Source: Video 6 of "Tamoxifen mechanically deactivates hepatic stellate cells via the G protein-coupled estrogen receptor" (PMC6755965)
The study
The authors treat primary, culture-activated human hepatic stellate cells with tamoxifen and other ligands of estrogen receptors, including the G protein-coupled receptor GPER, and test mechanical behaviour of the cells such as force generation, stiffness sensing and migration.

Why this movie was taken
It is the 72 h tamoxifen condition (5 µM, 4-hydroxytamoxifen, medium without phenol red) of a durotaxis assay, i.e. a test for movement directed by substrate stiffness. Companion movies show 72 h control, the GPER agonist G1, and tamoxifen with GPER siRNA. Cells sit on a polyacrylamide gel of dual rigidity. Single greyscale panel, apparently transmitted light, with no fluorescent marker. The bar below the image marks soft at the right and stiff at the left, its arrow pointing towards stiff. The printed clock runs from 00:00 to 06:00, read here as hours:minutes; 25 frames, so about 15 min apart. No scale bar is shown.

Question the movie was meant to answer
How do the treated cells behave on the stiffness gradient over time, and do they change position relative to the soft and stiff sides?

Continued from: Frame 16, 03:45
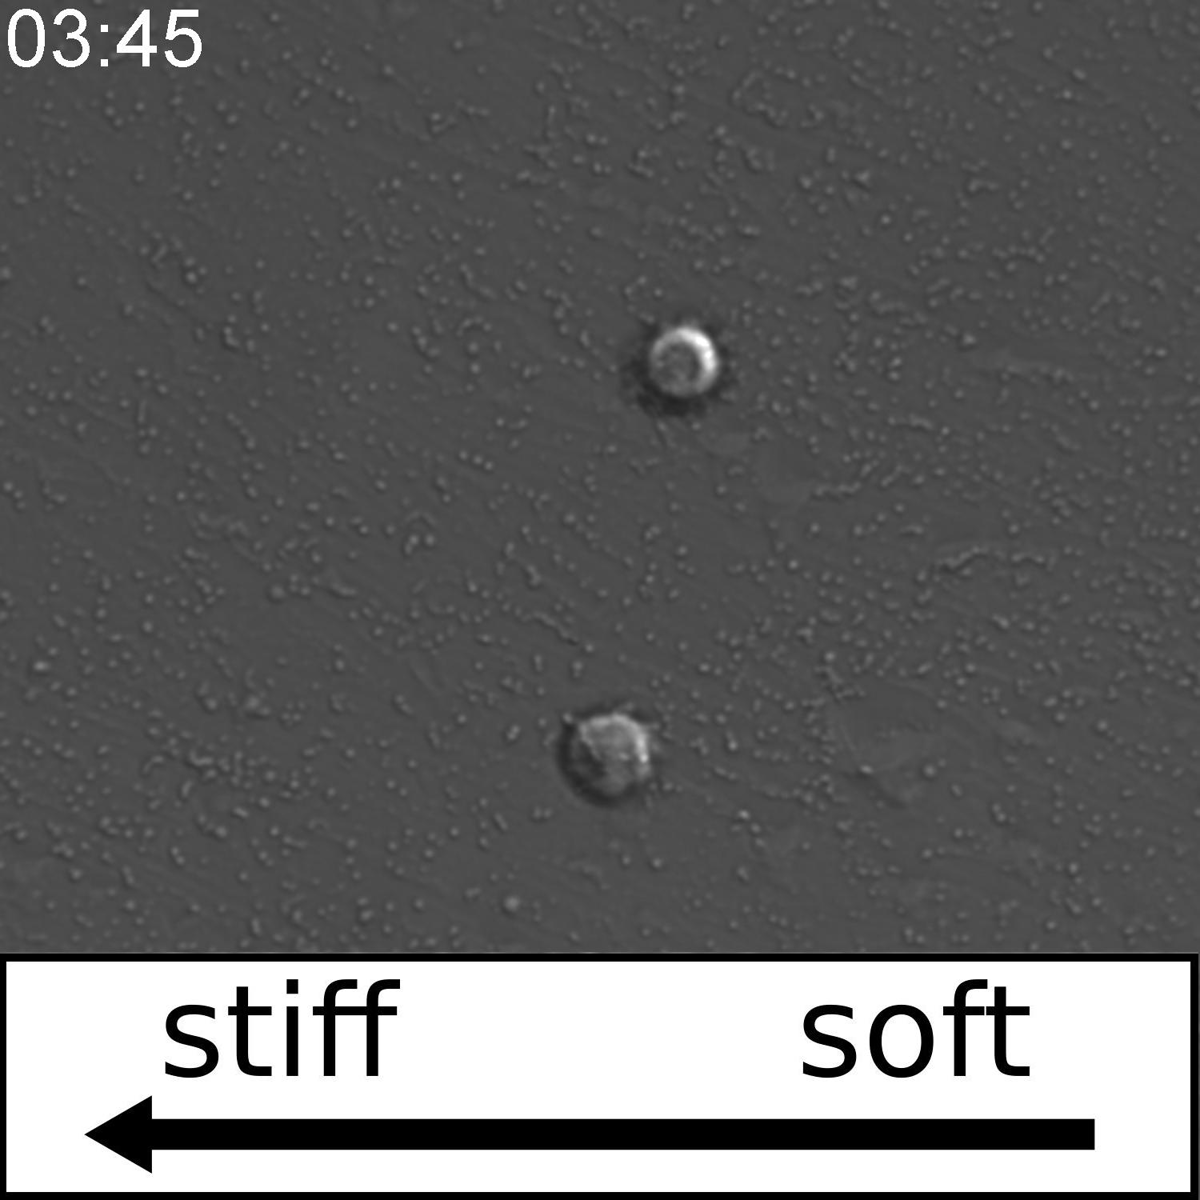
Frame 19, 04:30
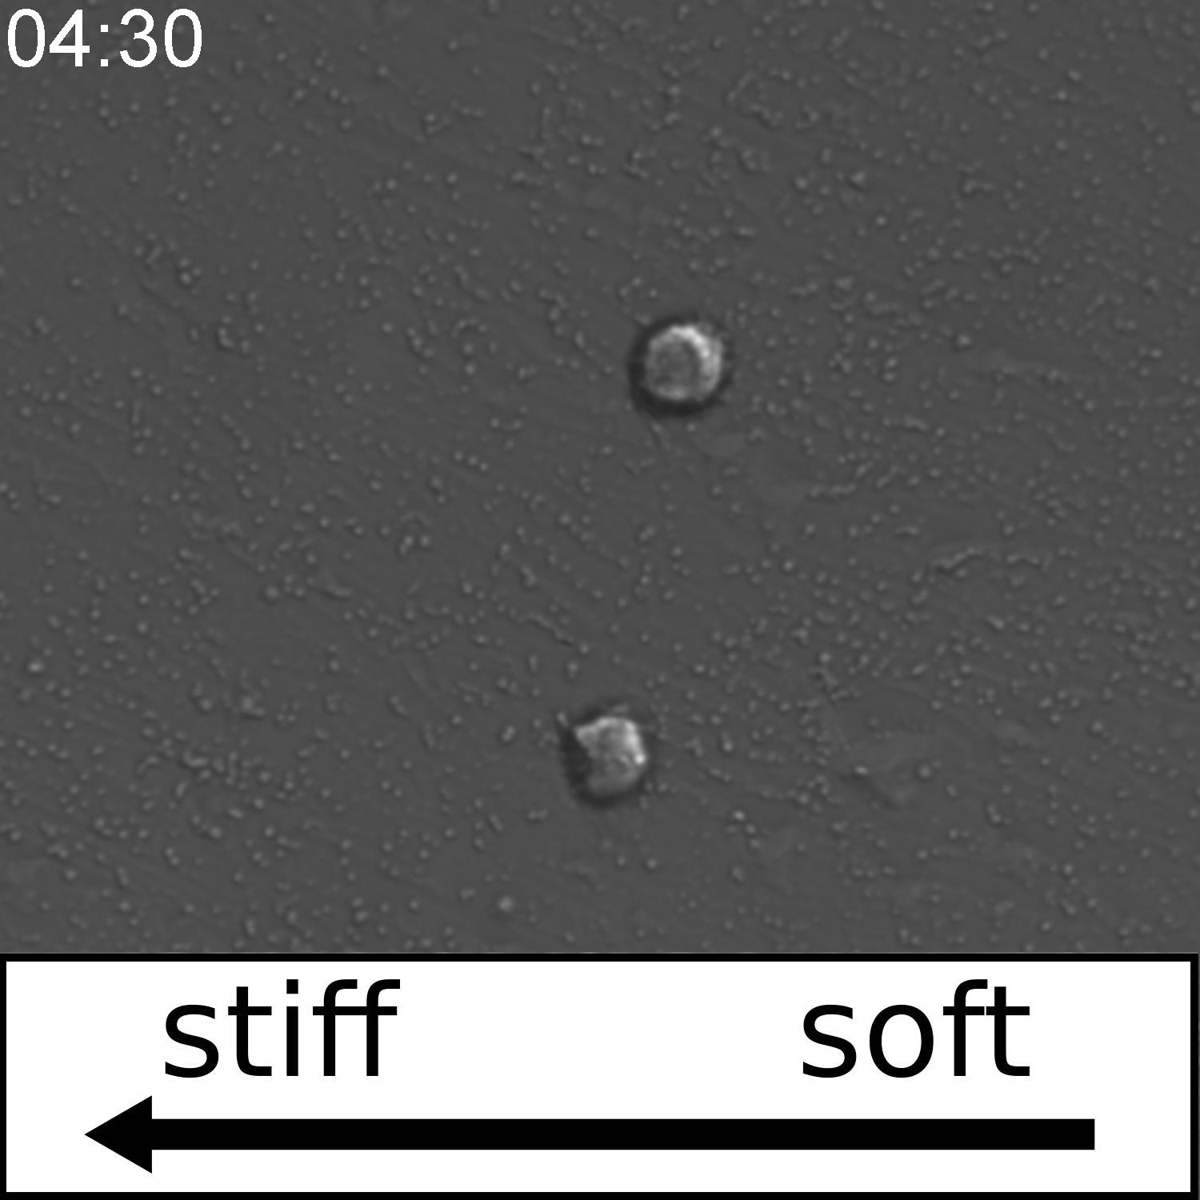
The lower cell holds on to one anchor toward the stiff side without moving up to it. The point at its upper stiff-facing corner stays in place at every time point, while the body beside it draws in and becomes more angular, turning the corner into a thin spike. Below the spike a darker lobe still reaches about as far toward stiff until 04:15 and draws in only slightly by 04:30, so this is a local withdrawal from the anchor and the cell's centre hardly moves. The spike is probably a retraction fibre tethered by a few surviving integrin contacts and held taut by cortical tension; a filopodium is less likely because its tip does not advance. Grip on stiffer gel has now lasted at least 90 minutes without traction that shifts the body.

The upper cell changes at 04:30: a low crescent of membrane appears along its soft-facing side, outside the bright rim of the tall body, making the cell slightly broader. It may be the start of a spreading edge, or broad blebs flattening against the gel; general relaxation of the cortex is less likely because the growth is one-sided. If it is an edge that grips, the body should follow. Neither cell makes net progress toward stiff.

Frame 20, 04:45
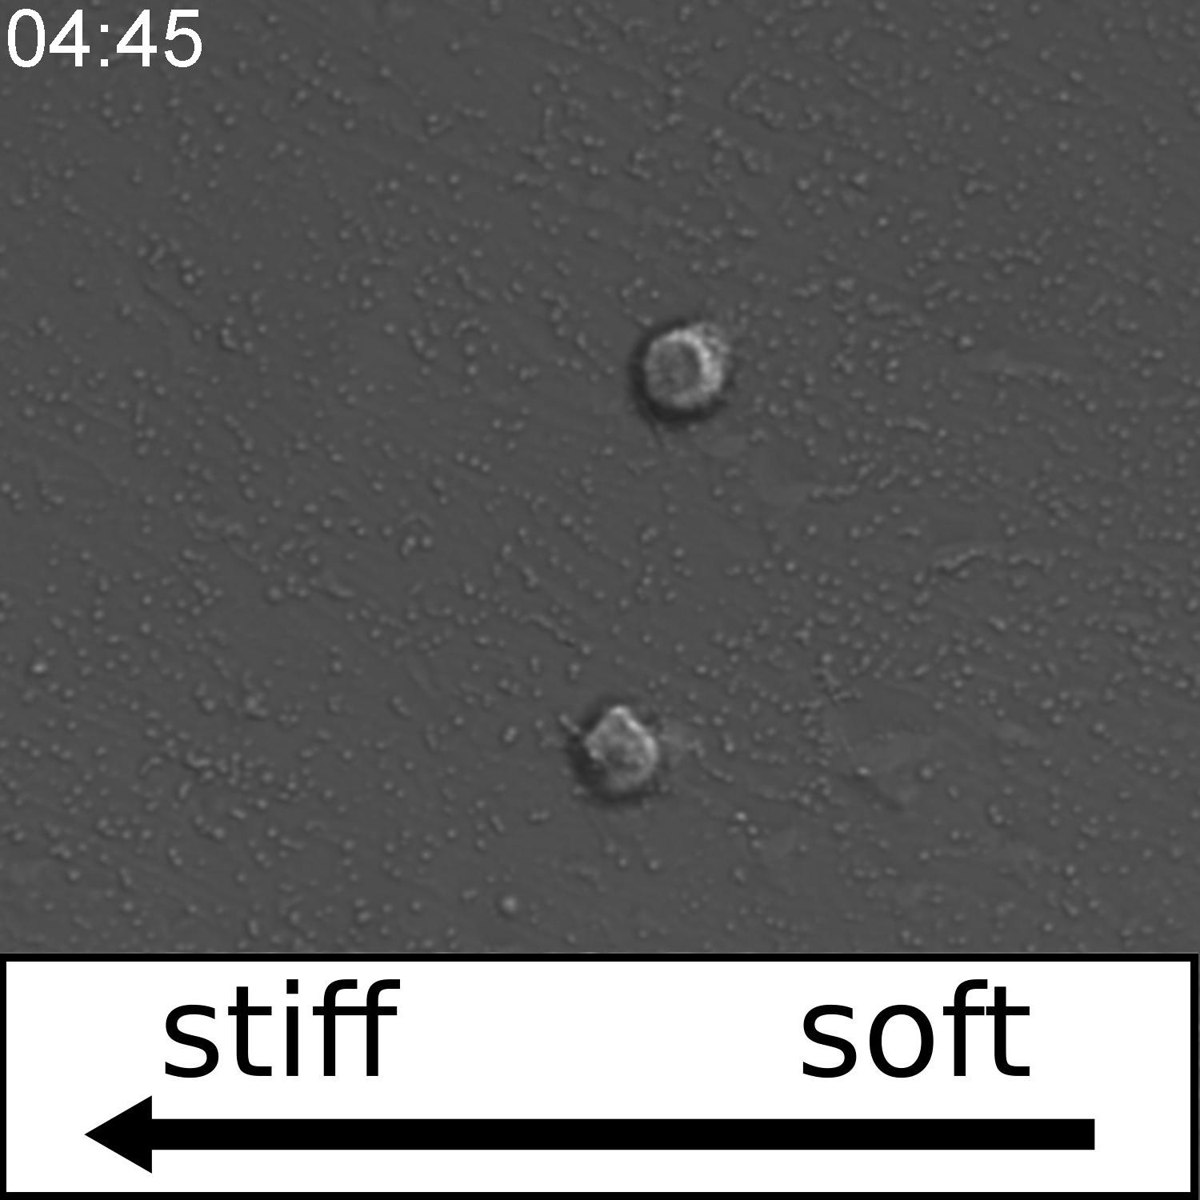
The lower cell moves slightly the wrong way for durotaxis: its body draws about a tenth of its width toward soft, while the spike on its stiff-facing side stays fixed to the gel and now stands out as a longer, thinner strand. A stationary tip with a receding body strengthens the retraction-fibre reading over a filopodium. The cell also raises a blunt peak at its upper edge, and a faint, flat patch appears beside its soft-facing margin. That patch may be a thin actin-driven lamella gripping the gel and helping to pull the body softward, but a flattened bleb or out-of-focus membrane would look similar. Whether it persists and the body follows will help separate these.

The upper cell widens the crescent it began at 04:30. The membrane on its upper, soft-facing side now extends farther and has a lumpy, uneven edge, while its stiff-facing margin stays where it was. A ruffling actin-driven edge or a group of merging blebs could both produce this. Growth that continues on the same side over two frames differs from the scattered knobs of earlier hours and gives the cell its first clear asymmetry, directed toward soft. The round body inside has barely moved.

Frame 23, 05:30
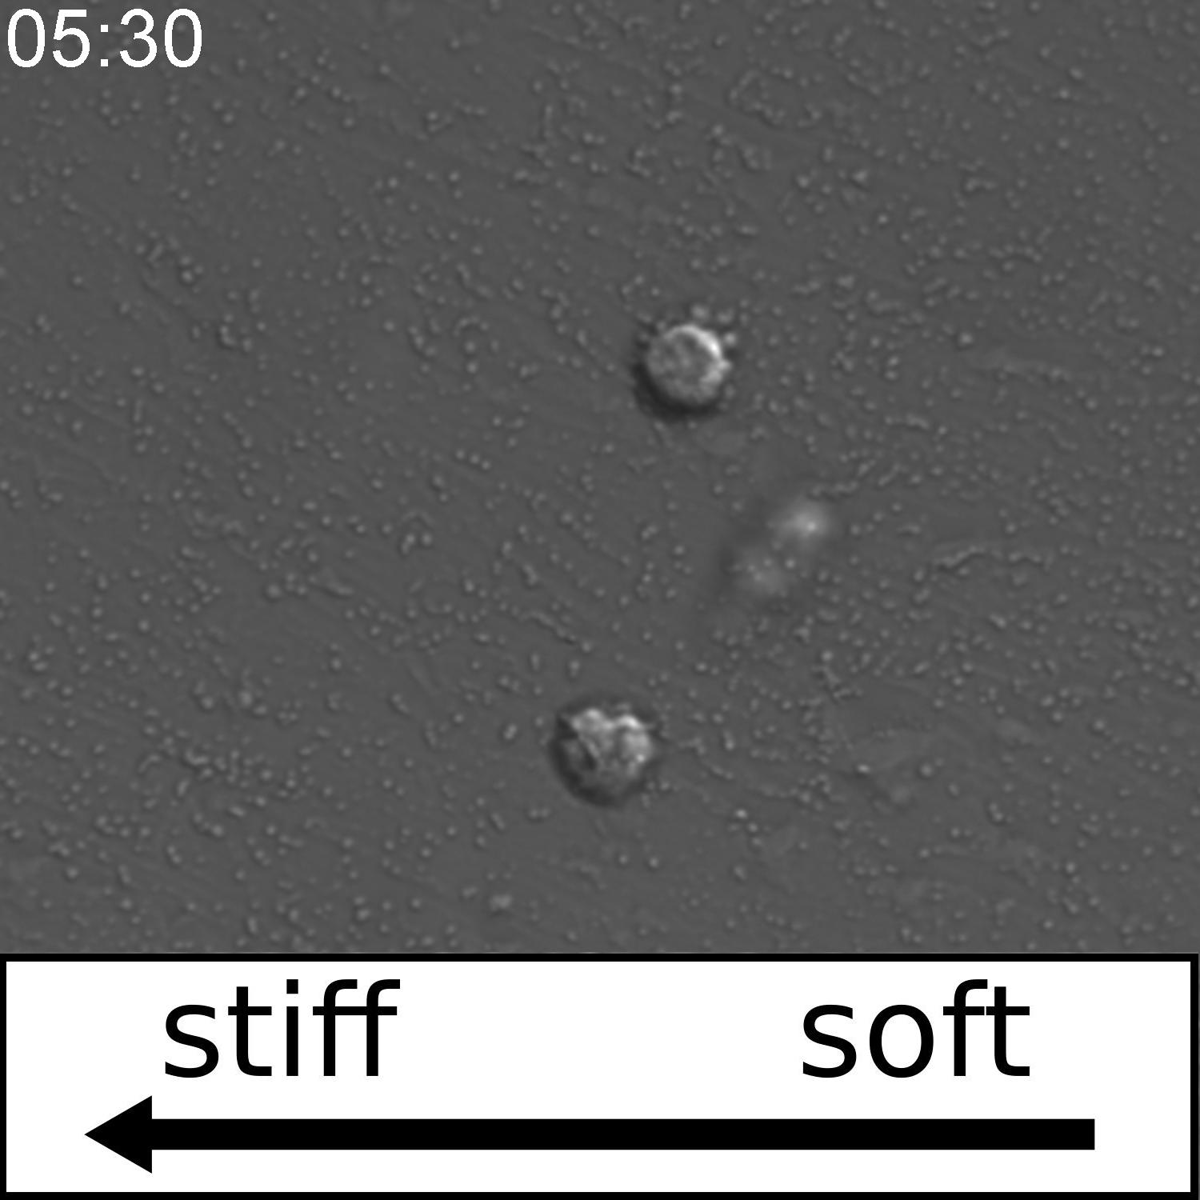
The upper cell makes the largest directed move so far, and it is toward soft. By 05:00 its soft-facing crescent has filled into a broad peak, and by 05:15 the body has shifted after it by about a fifth of its width, upward and softward, tapering behind. Protrusion first and body second is the order expected when a new edge gains some grip, although cytoplasm flowing into a large bleb would look similar. By 05:30 the cell has sprung most of the way back and rounded up, with knobs around its upper side where the peak had been. The new contacts, if there were any, probably failed and cortical tension recoiled the body. A streak below the cell has been there since the start, so it may belong to the gel; other fine strands in the taper may be retraction fibres.

The lower cell reverses its softward drift and fills back toward its stiff-side anchor. By 05:00 its body has widened over the base of the thin spike; its upper edge is then notched into two peaks by 05:30. Probably the surviving adhesion held while cortical tension eased, or actin pushed the edge forward. The expansion stops near the old anchor, so it looks like recovered shape. The faint soft-side patch is gone and the body did not follow it, which weakens my suggestion of a traction-bearing lamella.

The blurred pair between them is probably floating cells or debris, since both cells remain.

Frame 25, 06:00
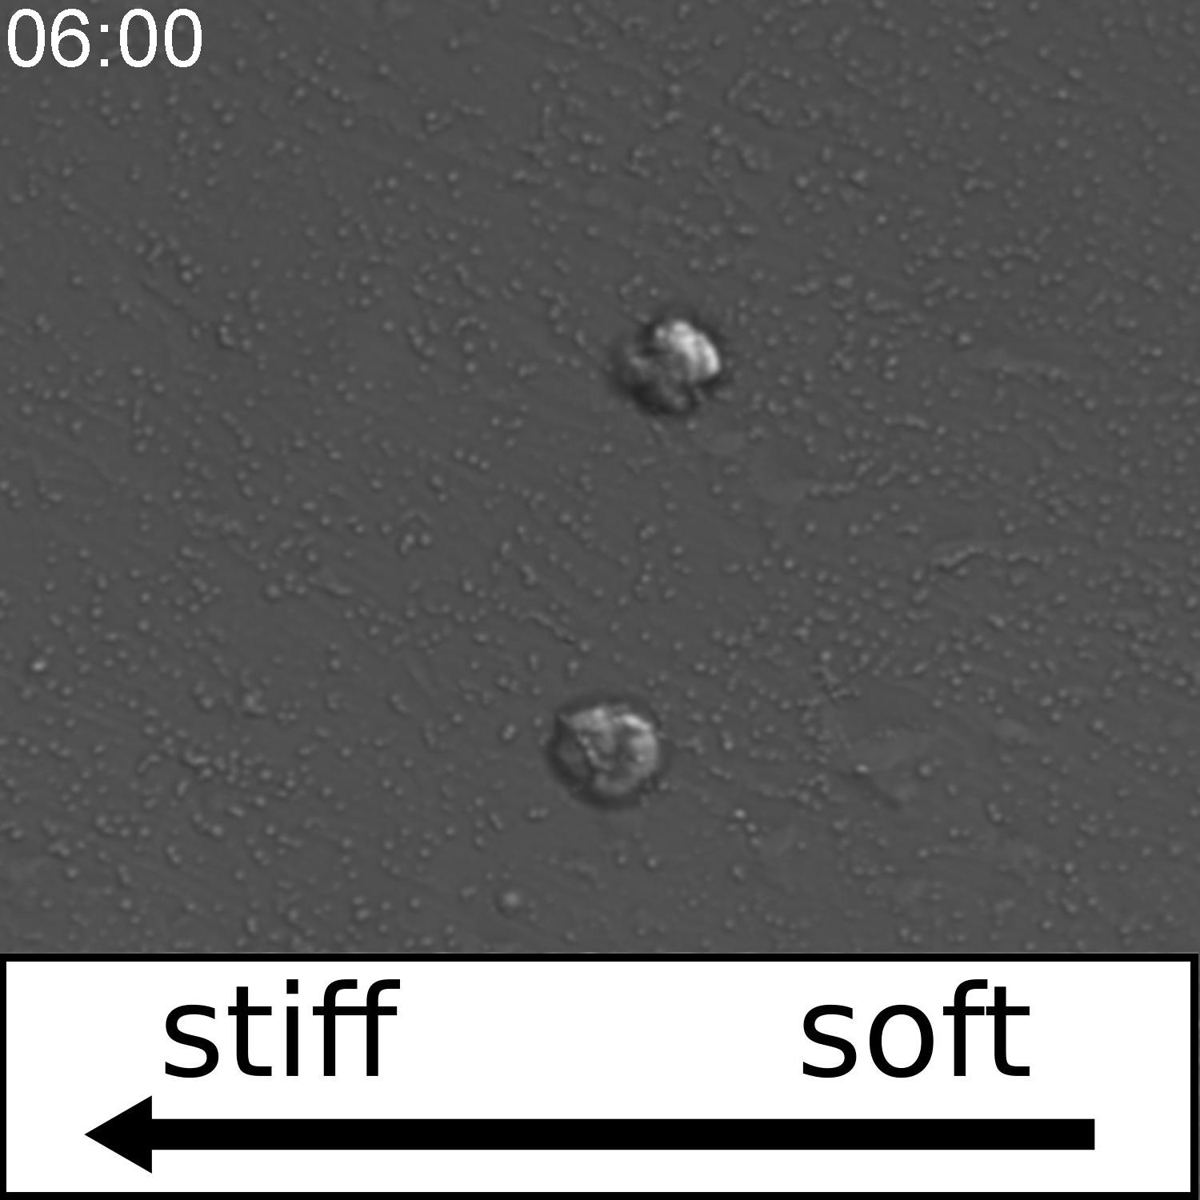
The upper cell switches from tight rounding to coarse lobing. By 05:45 it has drawn in its knobs and become smaller and smoother; by 06:00 its outline is broken into several lobes separated by clefts, the darker ones extending toward stiff and below. Probably contraction raised internal pressure and the cortex then gave way in places, producing large blebs. With no later frame, apoptotic break-up or a late, irregular division cannot be excluded, though there is no single clean furrow. The stiffward bulge is not evidence of traction.

The lower cell deepens its upper notch, then fills it, ending broader and rounder with growth on both sides, which fits continued shape change about weak anchors. The blurred pair is gone by 05:45, supporting floating material.

Over six hours, neither cell makes a sustained, protrusion-led move toward stiff. Impaired adhesion or force transmission after tamoxifen could explain this, but poor viability could too, and two cells without the control cannot assign the cause.

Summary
Hepatic stellate cells sense stiffness by pulling on integrin adhesions with actomyosin; in other mesenchymal cells, grip that strengthens on stiff ground biases protrusion and movement. Here, two cells keep changing shape but make little use of that machinery for travel. The lower cell starts angular and anchored at several points (00:00), then rounds up by 00:45, bulging past its stiff-facing margin as it pulls in elsewhere. Later it only fluctuates: it widens and retracts (01:00–01:15), partly reflattens (03:00–03:30) with brief thin flaps on both sides, stretches a thin strand from its stiff-facing anchor (04:30–04:45), refills toward it (05:00–05:30) and ends broad and rounded (06:00). The upper cell tightens at 00:30 and carries recurrent knobs, probably blebs. From 04:30 it pushes an edge toward soft, its body follows by about a fifth of its width at 05:15, then it recoils and ends coarsely lobed. The likely common state is residual cortical tension with too little stable adhesion to turn it into traction. In related cells, tamoxifen lowers RhoA activation and force generation in pancreatic stellate cells [PMC6322386], and a GPER agonist reduces the number, size and turnover of focal adhesions in fibroblasts [PMC7649801]. Neither was measured here.

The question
Descriptively the answer is clear: neither cell makes a sustained move toward stiff or soft. Between 00:00 and 06:00 each body ends only about a tenth of its width stiffward, within its shape changes. The lower cell's largest step (00:30–00:45) comes with rounding; the only move led by a growing edge, in the upper cell, goes toward soft and reverses. In the companion control, the cell also opens rounded, but it spreads within an hour and its body ends about four rounded-cell widths toward stiff. The cell given the GPER agonist flattens, then rounds again and makes no net stiffward move, while the tamoxifen cell with GPER siRNA spreads and elongates along the gradient. This pattern fits GPER acting in the tamoxifen response, but one to two cells per movie cannot establish it, nor separate lost stiffness sensing from weak adhesion or ill health.

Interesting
First, the lower cell keeps a point at nearly the same stiff-facing corner in many frames (00:00, 03:00, 04:30), even as its body rounds. One adhesion may outlive the others, perhaps favoured by stiffer gel. Confidence is moderate for persistence, low for a stiffness effect. Test with paxillin or vinculin imaging, and compare anchor lifetimes on uniform soft and stiff gels.

Second, the upper cell's soft-facing excursion (04:30–05:15) has the order of crawling, edge first and body second, then fails. It may show that protrusion survives when stable adhesion does not, or it may be one large bleb. Confidence is moderate for the order, low for the mechanism. Test with F-actin and adhesion markers at intervals of seconds. The lobing at 06:00 could be blebbing that turns apoptotic; a caspase reporter and longer recording would tell.

Third, the lower cell goes from partly spread to round within 45 minutes, while the control cell goes from round to spread over a similar time. Recent seeding could explain round cells at the start in both, but not the opposite course. Handling or light might contribute. Confidence is low, from few cells. Test by recording attachment from seeding, varying light dose and measuring viability alongside.

